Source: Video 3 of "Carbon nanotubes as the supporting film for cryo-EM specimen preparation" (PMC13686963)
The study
The authors lay crossed films of carbon nanotubes (CNTs) over EM grids, treat or functionalize them, and test them as a support for cryo-EM of purified proteins, of proteins from cell lysates, and of cells grown on the grid.

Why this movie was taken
It is part of the test of CNT grids as a substrate for living cells. Normal rat kidney epithelial (NRK) cells stably expressing GFP-tagged TSPAN7, a tetraspanin membrane protein (green), were seeded on fibronectin-coated CNT grids and filmed live by confocal microscopy. The green signal lies over a grey image with dark strands; no label names them, but the substrate is the CNT film. Single panel, with no printed clock or scale bar. A companion movie shows cells on glass. The methods for the CNT and glass comparison give about 12 h of culture before imaging, a 20x z-stack and one time point every 16.5 min; these settings probably apply here, but the caption does not say so.

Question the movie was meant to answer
How do NRK cells behave over time on a CNT substrate, including their shape and position, and does this differ from glass?

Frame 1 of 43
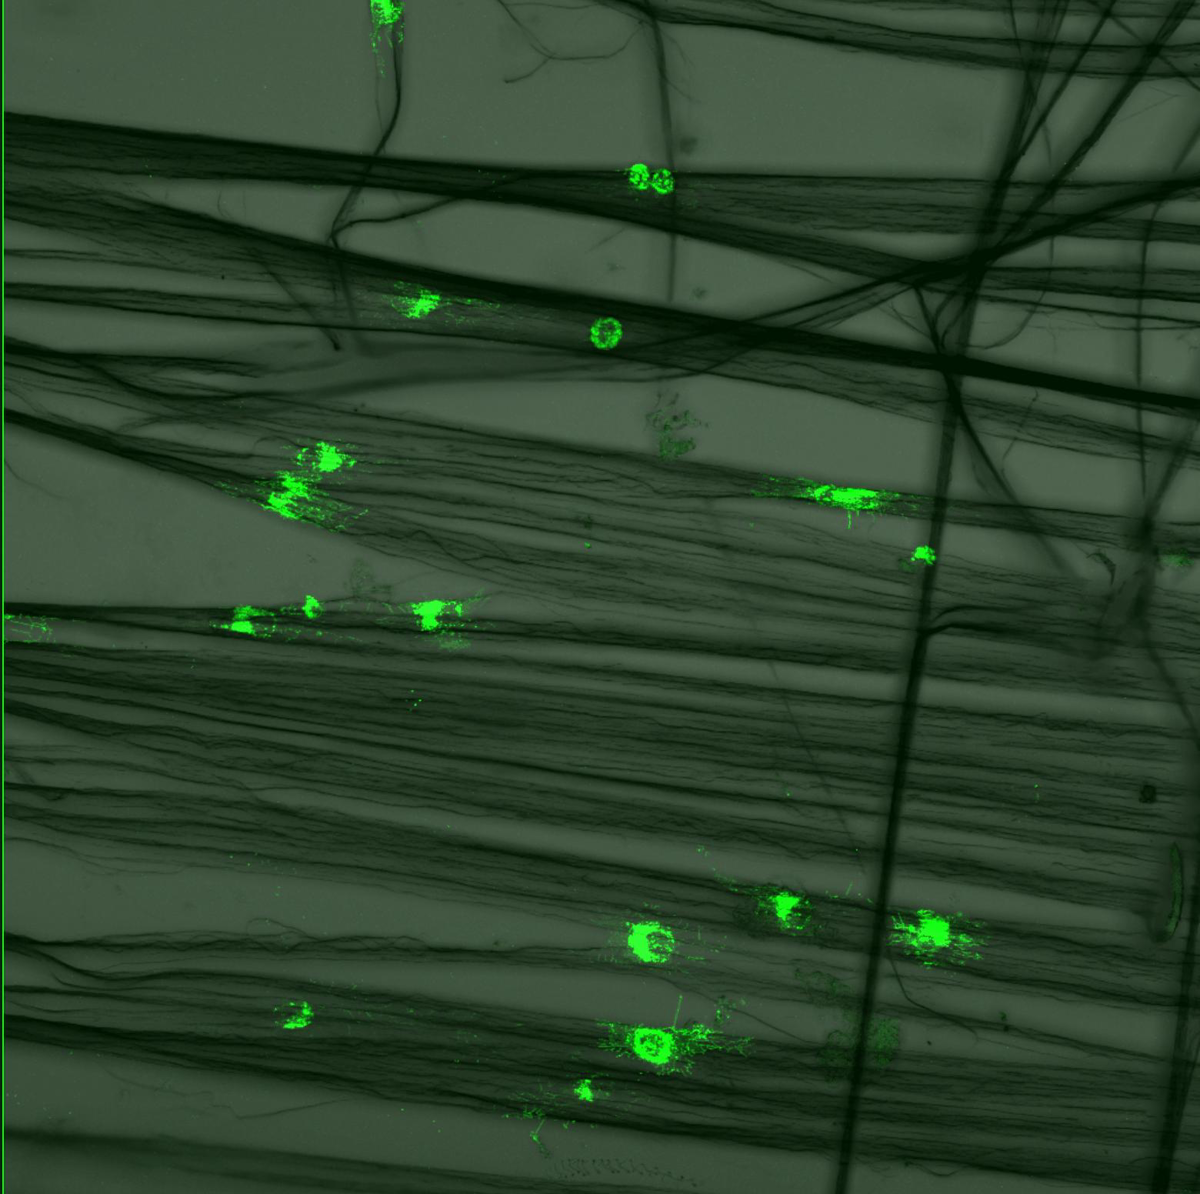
Normal rat kidney (NRK) epithelial cells are holding onto a scaffold of fibronectin-coated nanotube bundles, seen as dark strands with gaps between them. On fibronectin, such cells normally grip through integrins, pull on the attachments with actomyosin, and spread or crawl as new adhesions form in front and old ones release behind. TSPAN7-GFP marks plasma membrane and the vesicles that carry the tetraspanin. In other work on NRK cells, tetraspanins also mark the retraction fibres, and the migrasomes on them, that migrating cells leave behind. The movie asks whether a fibrous support, unlike flat glass, steers cell shape and movement.

The cells are sparse and at different stages of attachment. Several have spread, with a bright central mass, probably crowded perinuclear vesicles, and fine TSPAN7-positive streaks at their margins. Many streaks run parallel to the strands, and one cell near the crossing bundle is drawn out along its strand, suggesting contact guidance. Others are compact: a ring-shaped cell and a touching round pair on the upper bundles could be poorly attached, dying, or in or just after division; one frame cannot tell. Scattered puncta away from cell bodies may be membrane left by earlier movement, or simply debris.

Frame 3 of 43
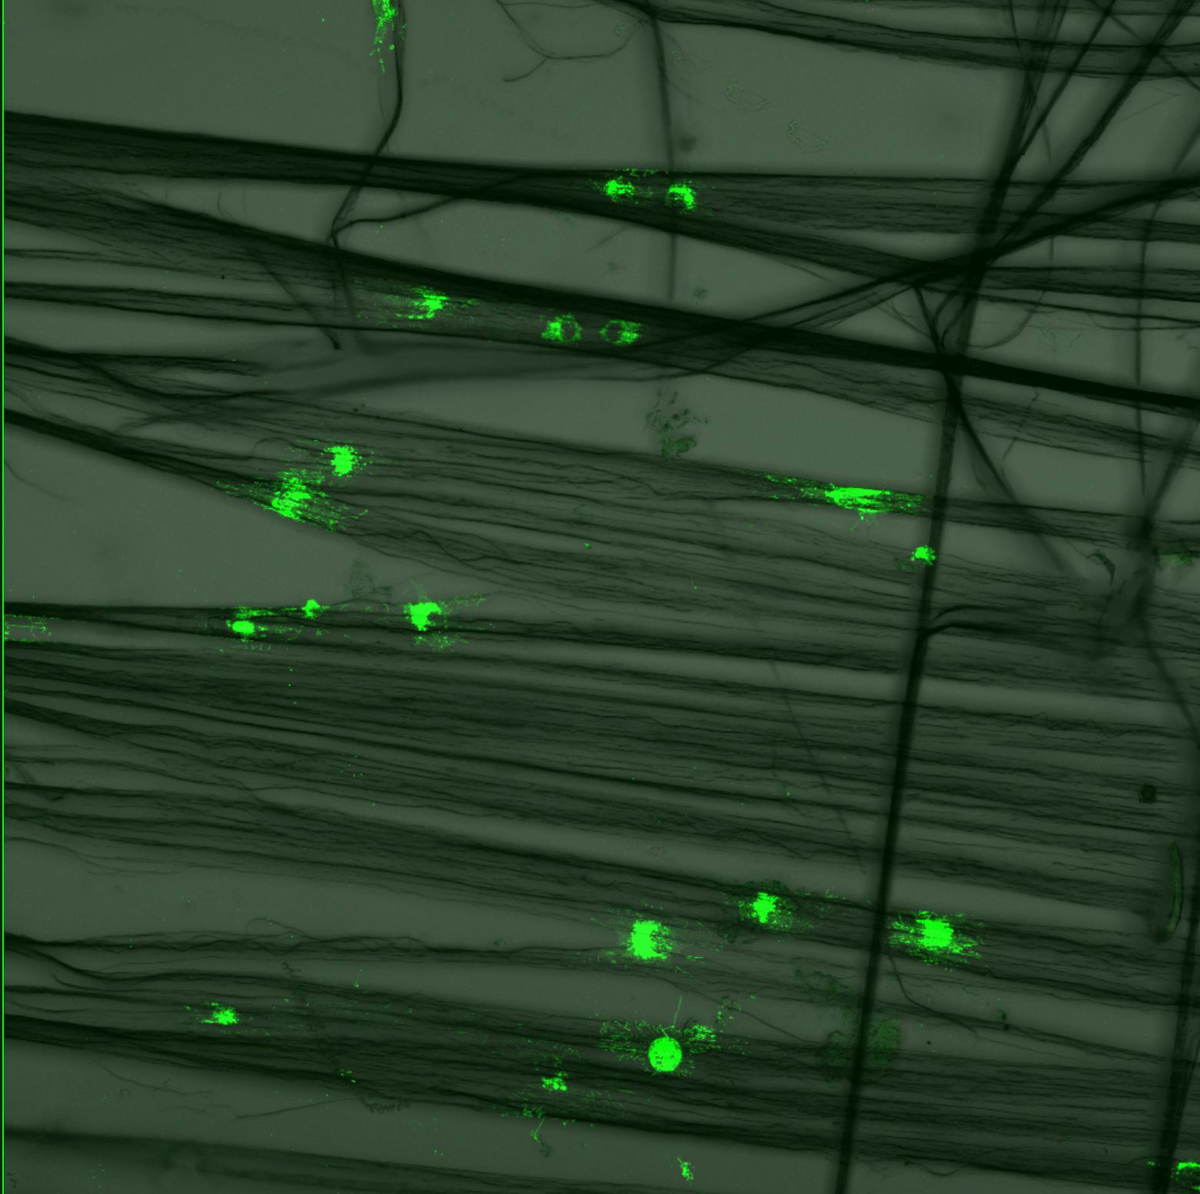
NRK cells are completing division on the nanotube scaffold, which settles the earlier doubt: the ring-shaped cell was mitotic, since it splits into two round daughters by the next time point. The touching pair on the upper bundle was very probably a division just finished. Both pairs then move apart and flatten, within about half an hour if the likely 16.5 min interval holds. The ring cell's daughters first sit oblique to their bundle, then line up along it, as expected if new integrin adhesions form mainly on coated strands and actomyosin pulls the cells along them.

Lower down, the spread cell with a ring-like centre has contracted into a compact, bright sphere, while TSPAN7-positive streaks stay where its margin was. These are probably retraction fibres, which in other cells anchor a rounded mitotic cell; detachment or death remains possible until it divides or respreads. A small neighbour crawls several body lengths along its bundle, whereas most spread cells hardly move.

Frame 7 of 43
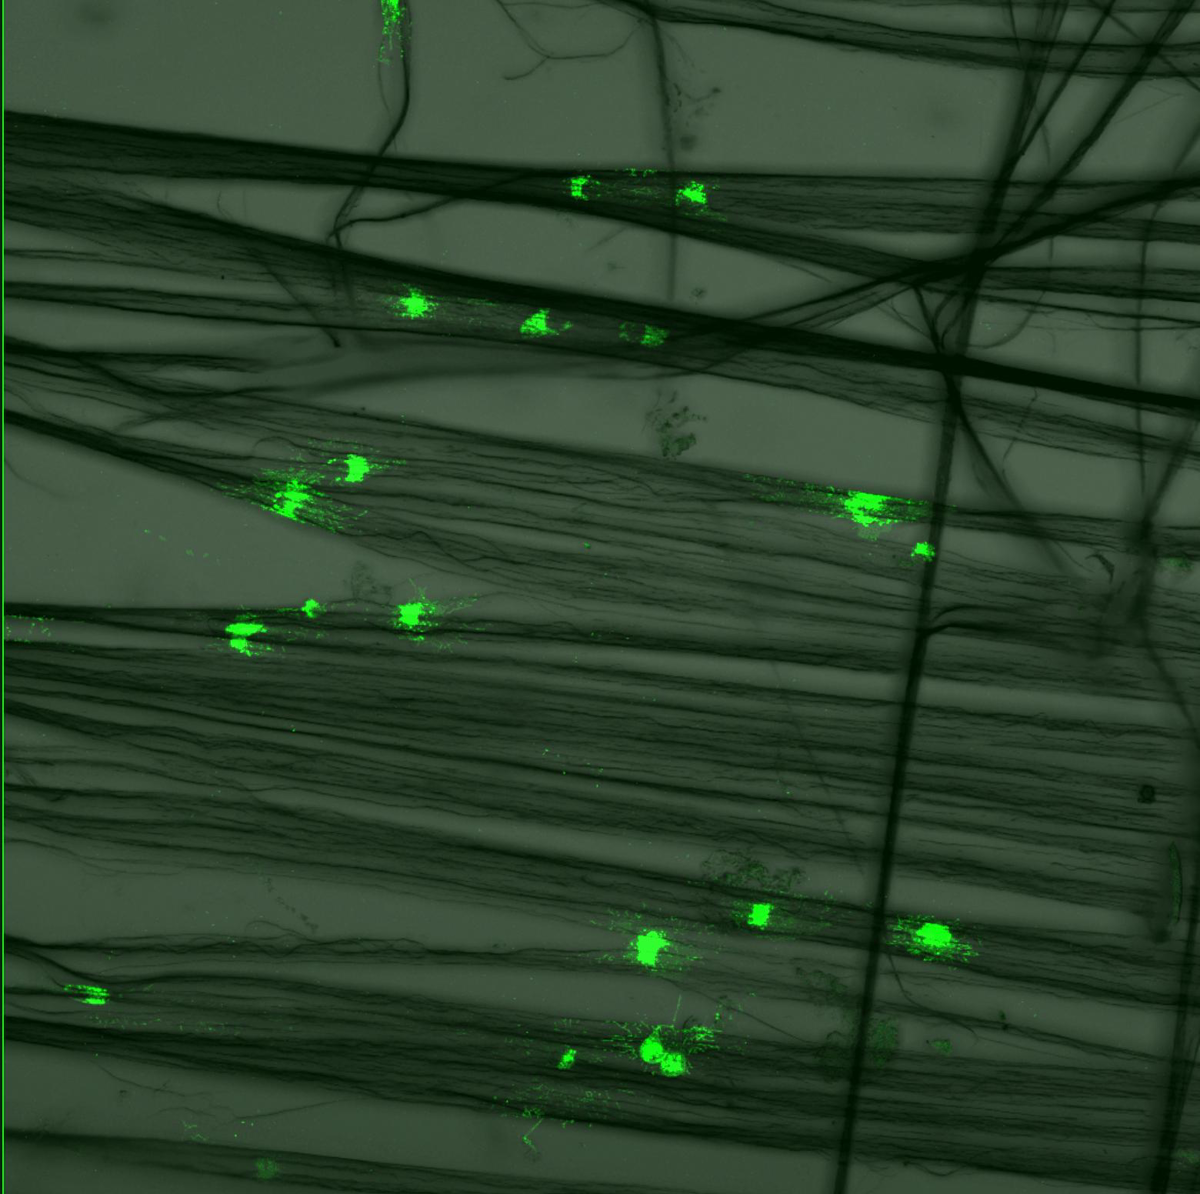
The rounded cell on the lower bundle was in mitosis, not dying or detaching: it stays spherical until the last interval, then becomes two touching round daughters. Rounding lasts about 50 minutes or more if the 16.5 min interval holds, plausible for mitosis. TSPAN7-positive streaks persist around it throughout, as expected of retraction fibres tethering a dividing cell to its former footprint.

The two earlier sister pairs keep separating along their bundles, nearly doubling their spacing. In the ring cell's daughters, TSPAN7 shifts from an even rim into uneven clusters, most clearly in the brighter one, probably as they respread and their vesicles regroup beside the nucleus. Faint puncta between the upper sisters may be membrane left behind.

The small crawler continues steadily along its bundle, with sparse puncta along its path that could be shed fibres or migrasomes. Most spread cells stay put and remodel their margins, so the strands seem to guide movement without forcing it.

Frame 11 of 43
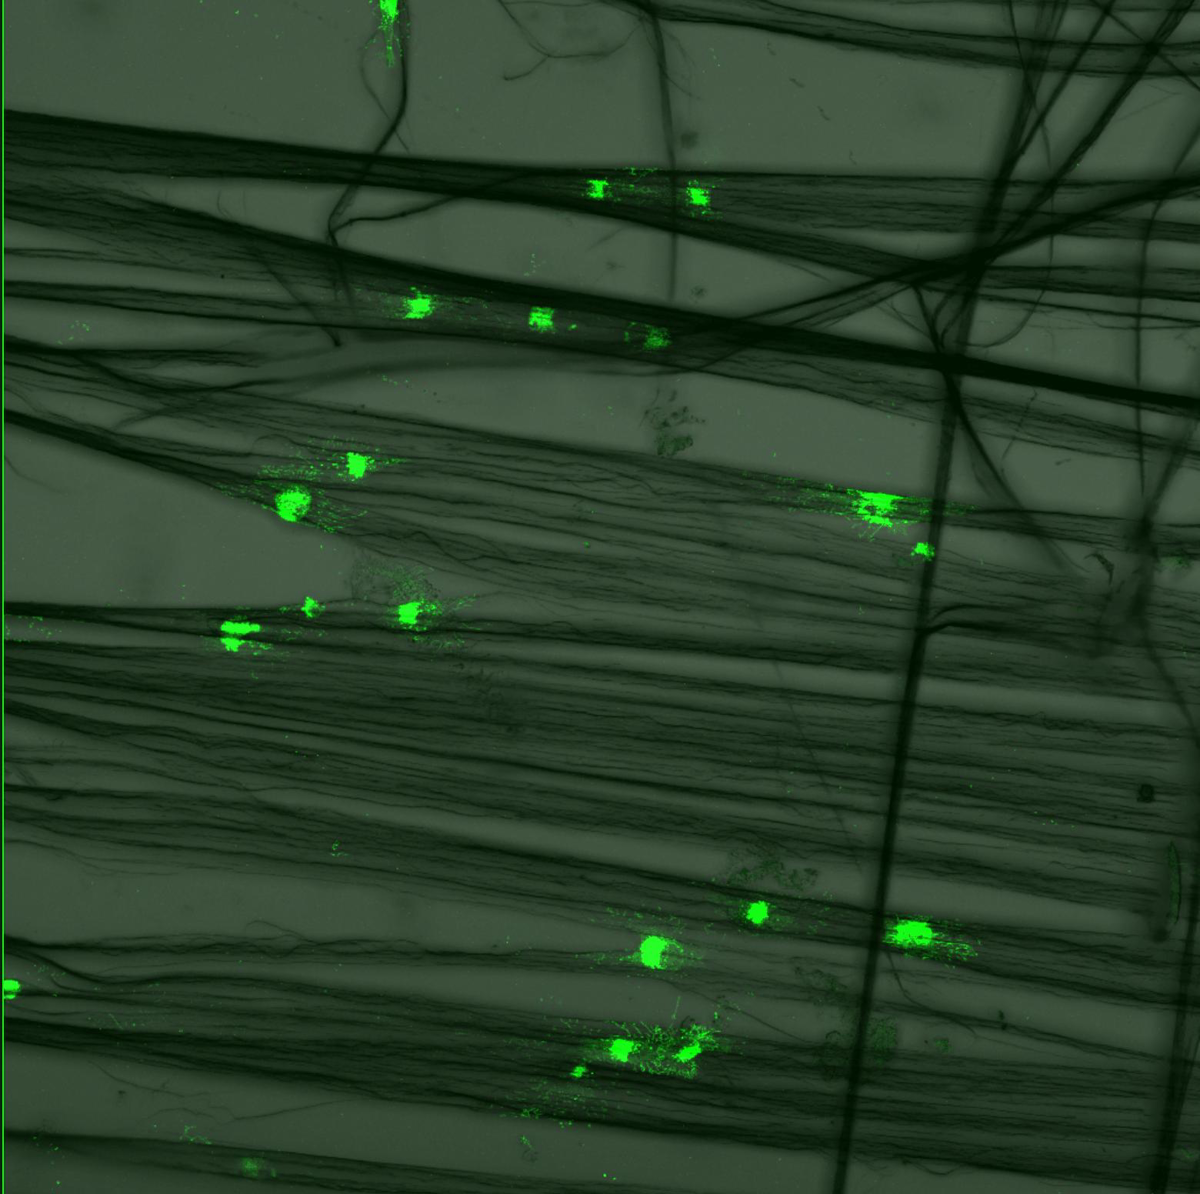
The newest daughters are reattaching and moving apart along the lower bundle. They begin touching and oblique, then become aligned with the strands, and their spacing more than doubles within half an hour to an hour, at 16.5 min per imaged time point (two of the four steps here repeat the previous image). A lacework of TSPAN7-positive threads and puncta is exposed between and around them. This is probably the mother's retraction-fibre footprint plus membrane left by the daughters, still held on the fibronectin-coated strands.

The earlier sister pairs have nearly stopped separating, and the uppermost pair has drawn slightly closer. The fast separation therefore looks like a brief phase of postmitotic respreading rather than lasting migration.

The spread cell at the left edge of the middle strands abruptly rounds up in the last interval, while streaks remain at its old margin. It is probably entering mitosis, though only a division would confirm this.

The small crawler reaches the edge of the field. The cell beside the lower crossing bundle shifts modestly along its strand, its streaks trailing behind.

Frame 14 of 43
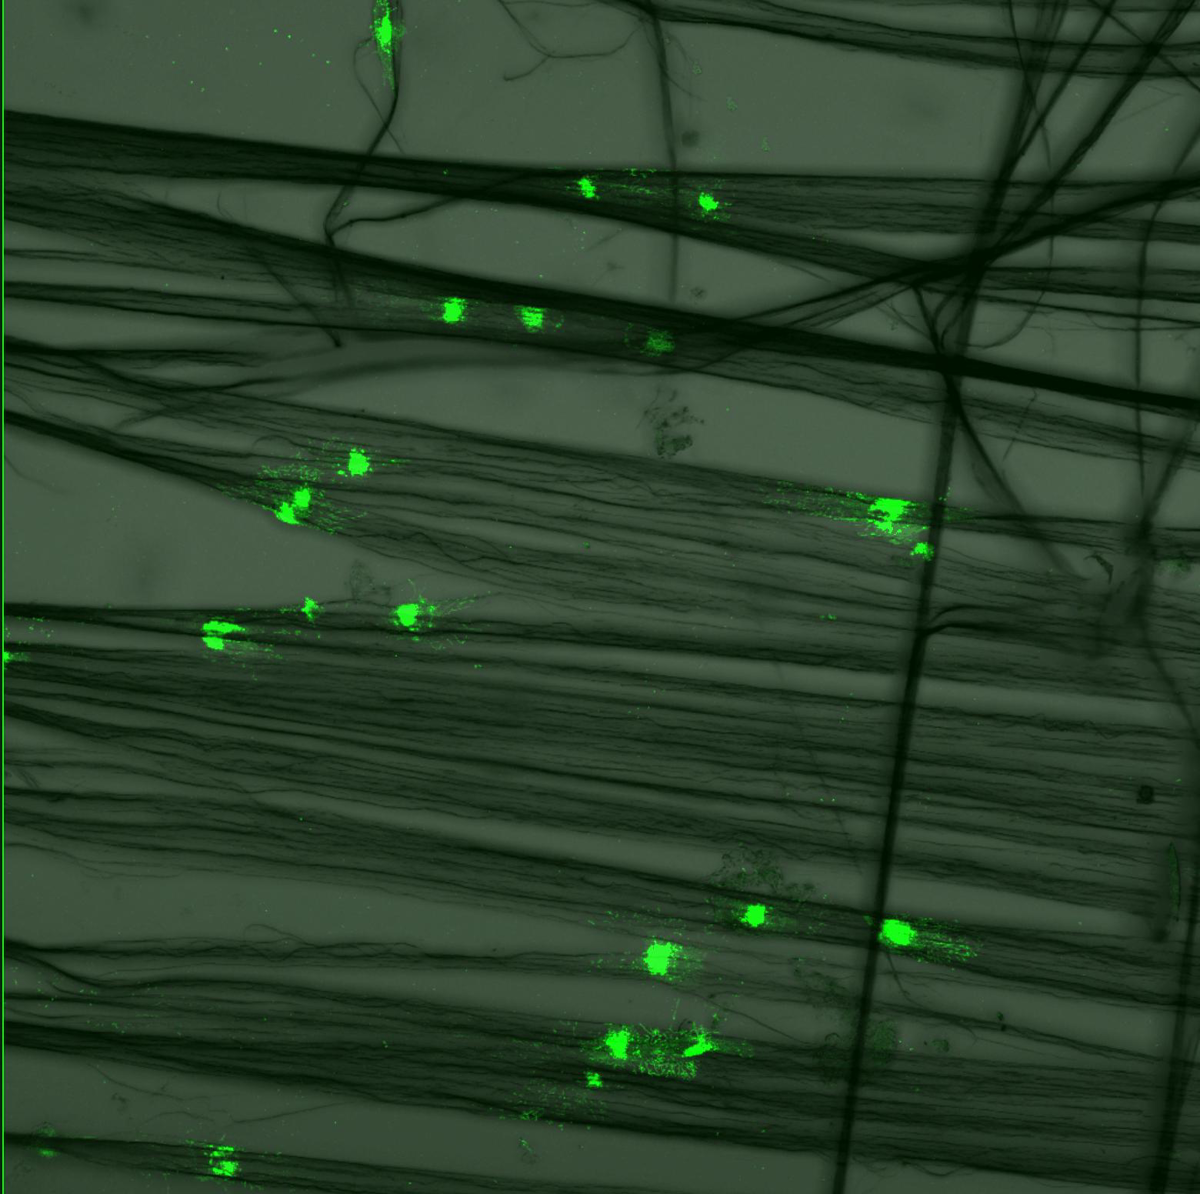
The rounded cell at the left of the middle strands was indeed in mitosis: it holds its spherical shape until the last interval, then becomes two touching daughters set obliquely to their strand. Rounding again lasts roughly 50 minutes if the 16.5 min interval holds, and its TSPAN7-positive streaks stay in place throughout, so the old footprint probably tethers the dividing cell. In other cells, retraction fibres guide spindle positioning and keep a memory of the interphase shape (PMC7614879).

The uppermost sisters resume separating, so their slowdown was a pause rather than an end. On the next bundle, the spread cell left of the ring cell's daughters crawls toward the nearer one and slows as the gap closes. The lower daughters edge apart, leaving their lacework behind. A small cell nearby meets the edge of the left daughter's footprint and then moves off it, probably a brief contact.

A cell partly in view since the start crawls further in along a thin strand running across the main direction, a faint TSPAN7-positive extension leading, so cells follow the local strand. Beside the lower crossing bundle, a cell inches along its strand while its streaks stay behind, consistent with retraction fibres.

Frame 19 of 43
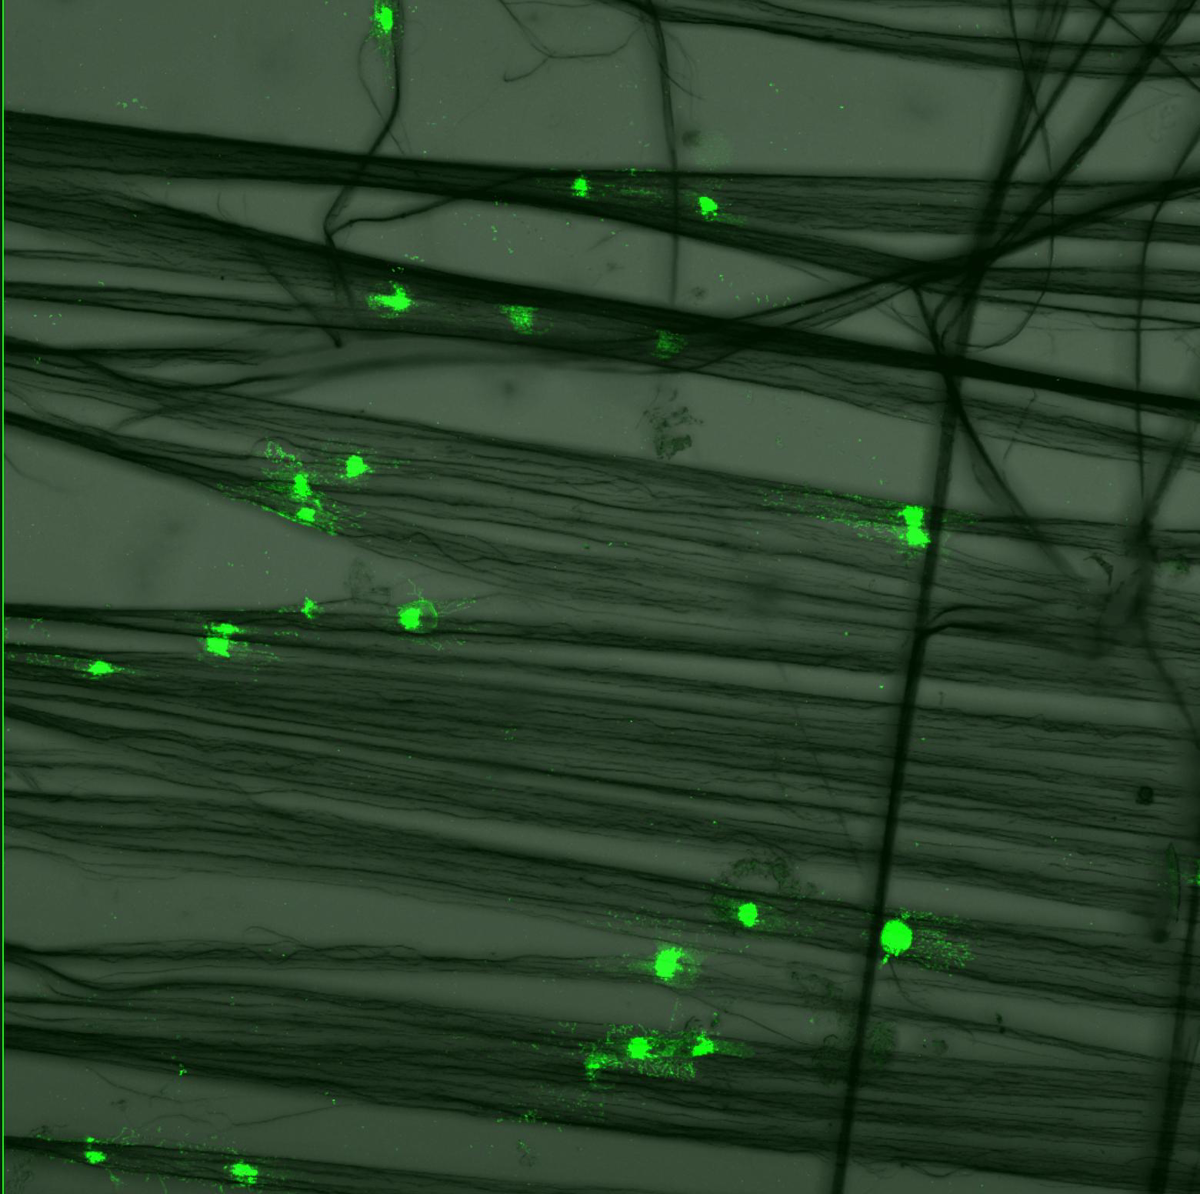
The newest daughters, at the left of the middle strands, are respreading, but they part across the strands rather than along them as earlier sisters did. They separate within about an interval, and each then sits on its own part of the mesh. A curved string of puncta above the upper daughter appears only at this time point; it could be a drifting clump rather than a lamella.

The cell beside the lower crossing bundle rounds into a bright sphere and leaves its streaks in place. It is probably entering mitosis, though no division is visible yet.

On the upper bundle, the left cell reverses before closing on its neighbour, retreats quickly, then turns partly back. This could be contact inhibition of locomotion, but the contact itself is not resolved. The lower sisters also reverse and draw closer by about a quarter, so migration after division is not persistently outward.

A newcomer crawls in along a middle strand and slows, trailing streaks. The cell near the upper crossing draws up to the crossing bundle, its rear fibres still attached, and runs into the small resident cell there; their bright bodies then stay touching.

One spread cell on the middle strands raises a thin TSPAN7 rim that arches from its bright mass over a dark compartment. The rim persists, too long for a typical bleb, and may be the cell's own membrane lifting as it becomes less flat, with the nucleus or a vacuole inside.

